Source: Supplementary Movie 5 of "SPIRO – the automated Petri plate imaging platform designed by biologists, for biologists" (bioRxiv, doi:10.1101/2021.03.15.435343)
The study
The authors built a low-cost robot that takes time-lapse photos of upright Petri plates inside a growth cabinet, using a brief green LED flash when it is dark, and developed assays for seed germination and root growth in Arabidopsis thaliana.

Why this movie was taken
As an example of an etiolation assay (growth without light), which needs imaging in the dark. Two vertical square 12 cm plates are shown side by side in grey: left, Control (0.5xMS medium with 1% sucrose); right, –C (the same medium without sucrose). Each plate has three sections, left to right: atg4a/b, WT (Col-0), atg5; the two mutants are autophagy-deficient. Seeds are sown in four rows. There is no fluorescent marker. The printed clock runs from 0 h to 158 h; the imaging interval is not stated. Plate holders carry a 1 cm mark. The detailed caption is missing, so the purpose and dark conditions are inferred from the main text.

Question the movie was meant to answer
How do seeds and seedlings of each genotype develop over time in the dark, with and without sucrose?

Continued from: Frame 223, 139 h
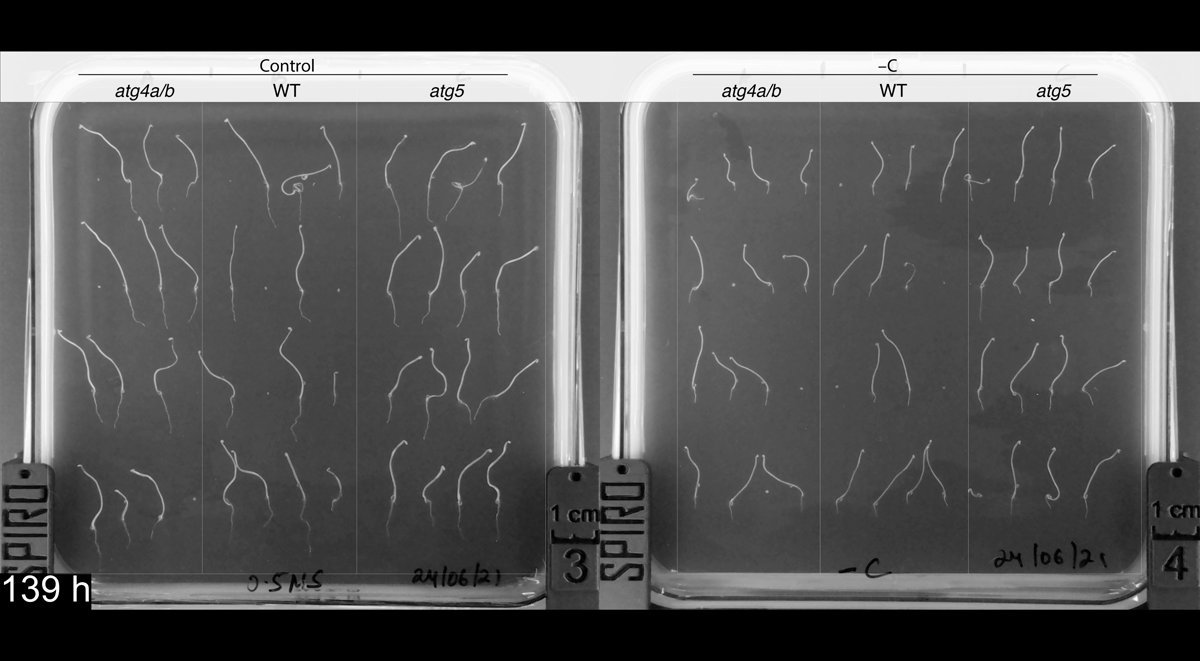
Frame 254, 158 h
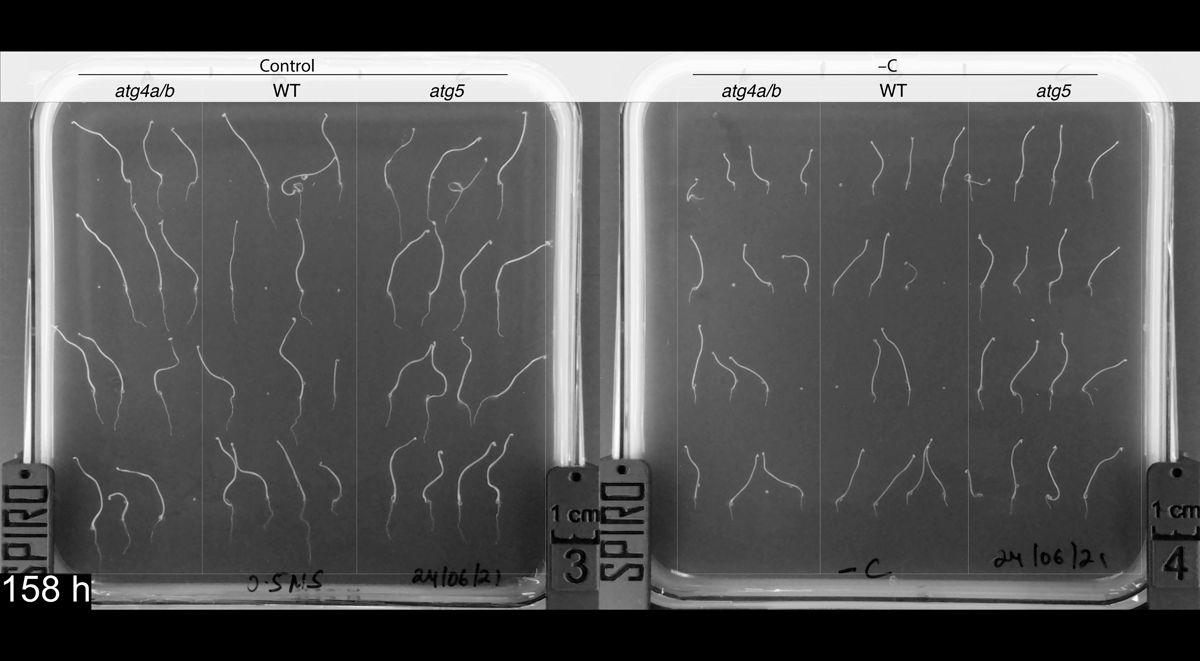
The early seedlings without sucrose have almost stopped elongating, whereas many on sucrose are still lengthening slowly. Between 139 and 158 h most established hypocotyls on –C hold their height to within about 1 mm in all three genotypes. On sucrose, early plants of all three genotypes, wild type included, gain roughly 1–3 mm. Depleted oil and protein probably limit cell expansion on –C, while imported sugar still supports it on the control plate.

One late *atg5* seedling on –C, lying sideways with its tip just lifting at 139 h, turns upward and adds about 4 mm, mostly by 154 h, with no root visible. It probably still has seed reserves, and it shows that *atg5* can elongate and reorient without either sucrose or normal autophagy. A late wild-type seedling on sucrose also rises about 3 mm.

Roots have changed little. Sucrose therefore has a clear effect: typical hypocotyls end at about 15–17 mm with it and 11–12 mm without. On –C *atg4a/b* ends about 1 mm below wild type, which is within the scatter between plants, and *atg5* does not, so neither mutant shows a consistent length defect here. Ungerminated seeds and uneven starts limit the comparison, and survival would need a test such as regrowth in light.

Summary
In this assay, stored reserves, with or without sucrose from the medium, pay for growth while the seedling probably stays in its dark programme (long hypocotyl, closed apex). Until 29 h no radicle was visible in any genotype; a few seeds only slid downward in free water. From about 40 to 55 h radicles emerged in some seeds of all genotypes on both media, so neither sucrose nor intact autophagy is required for germination.

By 85 h the tallest hypocotyls reached 6–9 mm, and roots were already shorter on –C in wild type and *atg4a/b*. By 109 h the tallest hypocotyls stood 10–13 mm on both media, but those on –C were slowing, and *atg4a/b* was already shorter there. Hypocotyls on sucrose then kept growing at about 0.15 mm per hour to 139 h and more slowly after, ending typically at 15–17 mm with the tallest near 19 mm; on –C most early plants stopped at about 8–14 mm. Reserve depletion probably limits cell expansion there, while imported sugar prolongs it. Latecomers kept rising on both plates, including an *atg5* seedling on –C that turned upward around 139 h.

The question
The movie answers this partly. It shows the developmental sequence well: seeds at 0–29 h, radicles by 55 h, tall hypocotyls by 85 h. The sucrose effect is clear: compare 109 h, when roots differ and hypocotyls are only starting to, with 158 h, when typical hypocotyls differ by 3–6 mm. All three genotypes show it. Neither *atg4a/b* nor *atg5* has a consistent length defect against wild type, with or without sucrose, so autophagy is not visibly limiting here. On –C *atg4a/b* ends about 1 mm shorter than wild type, but this is within the scatter and *atg5* does not share it.

A modest defect could be missed, because there are only 16 seeds per group, one plate per medium, staggered germination and some seeds that never germinate. Darkness is inferred, and survival and cell condition are not shown.

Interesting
The root responds to missing sugar before the hypocotyl does: in wild type and *atg4a/b* roots on –C nearly stop at about 3 mm by 85 h, while hypocotyls slow at about 95–109 h and nearly stop by 139 h. The root may depend on sugar-driven TOR signalling while reserves serve shoot expansion. I am fairly sure of the order, unsure of the cause. *atg5* roots on –C stop later and longer, at about 5 mm. Meristem counts, TOR inhibitors and an osmotic control such as mannitol would test it.

In other work, dark sugar starvation inactivates TOR and BZR1 is then degraded, partly through autophagy (PMC8153450). Autophagy mutants might then be expected to keep elongating on –C, yet both slow as wild type does. Plain shortage of carbon is the simpler reading; BZR1 levels in these seedlings would decide.

All 32 *atg5* seeds produced a seedling by 158 h, against 24 wild-type and 25 *atg4a/b*. Seed age or dormancy is likelier than a gene effect, since *atg4a/b* does not share it, although both mutants' seeds are known to store less 12S globulin (PMC6018931). Matched, stratified batches and *atg5* complementation would decide.

Many hypocotyls lean outward, toward the nearer side of the plate: *atg4a/b* one way and *atg5* the other, by about 5–6 mm at the tip on sucrose and 3 mm on –C. Genotype and position are confounded. This could be phototropism toward imaging flashes scattered by the plate rim, or contact with agar or lid; I hold it loosely. Plates imaged only at the end, randomised genotype positions and phototropin mutants would separate these.

